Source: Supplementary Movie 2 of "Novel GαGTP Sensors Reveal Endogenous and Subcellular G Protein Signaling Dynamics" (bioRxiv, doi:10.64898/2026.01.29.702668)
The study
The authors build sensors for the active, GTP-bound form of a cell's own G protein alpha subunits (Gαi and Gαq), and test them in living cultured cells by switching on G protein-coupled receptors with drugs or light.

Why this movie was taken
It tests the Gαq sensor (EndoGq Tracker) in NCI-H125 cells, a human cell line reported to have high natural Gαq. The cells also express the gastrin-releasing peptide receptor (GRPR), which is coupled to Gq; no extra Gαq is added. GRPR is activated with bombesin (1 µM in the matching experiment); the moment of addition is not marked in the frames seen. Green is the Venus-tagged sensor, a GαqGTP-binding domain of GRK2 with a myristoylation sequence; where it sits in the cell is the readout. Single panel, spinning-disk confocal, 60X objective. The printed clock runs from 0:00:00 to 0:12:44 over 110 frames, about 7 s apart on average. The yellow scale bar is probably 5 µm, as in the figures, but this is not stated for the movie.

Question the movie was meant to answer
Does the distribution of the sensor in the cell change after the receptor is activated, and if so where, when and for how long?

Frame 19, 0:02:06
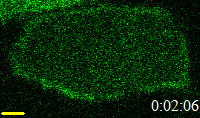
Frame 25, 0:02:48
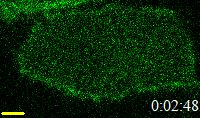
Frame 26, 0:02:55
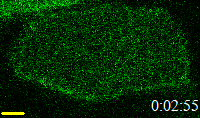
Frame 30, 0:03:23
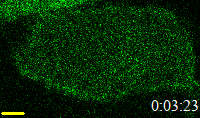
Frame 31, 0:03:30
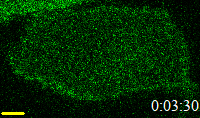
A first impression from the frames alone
Sensor leaves the membrane over about ten minutes while bombesin is thought to remain, so Gαq output adapts. In the frames, sensor lines most of the free edge from about 0:01:17 to 0:02:20. The rim then fades while the cytoplasm refills, and by 0:12:44 the pattern is close to rest. Opposite changes in rim and cytoplasm argue against bleaching, and the return of sensor to its original zones argues against focus loss. GαqGTP lives only seconds or less once RGS proteins or PLCβ act on it, so a decline over minutes should track a slow change in loading rate, GTPase acceleration or competition for GαqGTP. Which of these falls is inference. The background does not describe this adaptation, and it bears on whether the sensor reports activity for as long as agonist is present.

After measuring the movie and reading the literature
Gq signal sensor slips back off the membrane
In the one responding cell of this movie, a sensor for active Gq jumps to the cell edge within about half a minute and drifts back inside over ten minutes; the authors report this themselves, in this movie's own legend, saying the drug was still there.

What cannot be tested here comes first: the movie shows neither drug level nor receptor activity, has no z-stack, and holds one responding cell.

In that cell (1 of 1 fully framed) the sensor for active Gαq leaves the cytoplasm for the cell edge, stays about a minute, and goes back. The rim-to-cytoplasm ratio is 0.78 before, 1.57 in frames 12-20 and 0.88 in frames 101-110; 87% of the rise is lost. A second measurement, made along the bottom edge without an intensity mask, also gives 87%, with the rim losing 76% of its own gain and the cytoplasm regaining 89%. The original perinuclear pattern returns. The observation is confirmed.

Bleaching does not explain it: the cytoplasm brightens and the neighbouring cell does not dim. Focus is an unlikely cause, since the bottom edge moves only about a pixel and all six sectors fall. Against a perfectly clean reading, measured area and in-plane total change by 5 to 15%. The neighbouring cell, only partly in view, shows no clear recruitment, so 1 of 2 visible cells responds. The same analysis of Movie 1, a Gi sensor, gives a lasting rim; that checks the method but does not test Gq.

Adaptation of Gαq output is a sound reading that rests on the paper's other experiments. Mean recovery is 86% in nine NCI-H125 cells (Table 22). It also occurs with a second receptor, while miniGq, a reporter of active receptor, stays put, and added Gαq abolishes the return (Fig. 5; Fig. S7). Gγ9 returns too, which suggests that heterotrimers re-form, but its timing differs between Fig. 5d and Fig. S6, and the cell line for the miniGq test is given as HeLa in the text and NCI-H125 in the legend. So competition for GαqGTP and partial receptor uncoupling stay open, and the authors say that the mechanism needs more work. A no-bombesin control is flat (Fig. S9b).

The finding is the authors' own. It is in this movie's legend, in Fig. 4f and in most of Fig. 5. Waning Gq activity with agonist present was seen by FRET in 2011 (PMC3129320), and adapting PIP2 hydrolysis under bombesin by the same group in 2021 (PMC8138763). A possible two-phase decline did not survive a change of start frame. Real, already reported, low interest.

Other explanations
Partial or full loss of receptor coupling as main cause: not a true alternative to falling GαqGTP, but one possible cause of it; full desensitization or internalisation about 10%. Against: GRPR-mCh and miniGq remain at the membrane (Fig. 5b) and added Gαq sustains the sensor (Fig. 5c). Limits: text says HeLa for Fig. 5b, legend says NCI-H125; overexpressed receptor and miniGq binding could mask partial loss (inference). The authors allow waning activation efficacy.

Competition by effectors, RGS or GRK2 with no fall in GαqGTP: about 12%. Against: Gγ9 return, and the same Gγ9 recovery without the sensor (76.0 vs 76.1%, n = 18 and 17). The loose Gγ9 timing weakens this. Not directly tested.

Focus or shape change as sole cause: about 3%. Area and in-plane total do change; against, the bottom edge moves about 1 px, all sectors fall and the perinuclear pattern returns, and other cells repeat it.

Photobleaching: under 1%. Cytoplasm brightens, neighbour does not dim, no-bombesin plot flat to 400 s, n = 13 (Fig. S9b).

Loss of bombesin: about 3%. Not checkable in the movie; with added Gαq the response lasts over 1000 s (Fig. 5c).

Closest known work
Source preprint 10.64898/2026.01.29.702668 (opened): same cell line, receptor, agonist, sensor, movie and conclusion. Nothing is left as new in the main finding.

PMC3129320, BMC Biol 2011 (opened): nearest independent paper. Gq FRET sensor in HeLa cells, endogenous H1 receptor; Gq activation is partially desensitized "even in the continuous presence of agonist", prolonged by receptor overexpression. Differs: tagged Gαq and Gγ, histamine, partial decline.

PMC8138763, J Biol Chem 2021, same group (opened): GRPR or M3R in HeLa; PIP2 hydrolysis partly adapts in 3-8 min, miniGq stays, added Gαq prevents adaptation. Differs: Gγ9 stayed translocated there, and desensitization and GTPase action were rejected as main causes.

PMC5105084, Sci Rep 2016 (opened): p63RhoGEF619 moves to the membrane on Gαq activation, with added Gαq, reversed by antagonist; no adaptation in the passages read.

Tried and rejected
Bleaching, repeated frames, saturation, background drift: rejected. Segmentation threshold: three fixed, one adaptive, and one mask-free method agree. Local loss only: rejected, six of six sectors fall. Response of the neighbouring cell: looked for, none found. My first statement that the rim itself hardly falls was narrowed after the mask-free test. Two-rate decay: not robust, and time constants depend on method and start frame (179-441 s without the mask; 221 s and 297 s with masks), so none is claimed. A rim-only exponential fit was not usable. The first mask-free script stopped with an error and was rewritten. Movie 1 with the same pipeline showed no decline, so the method does not create one.

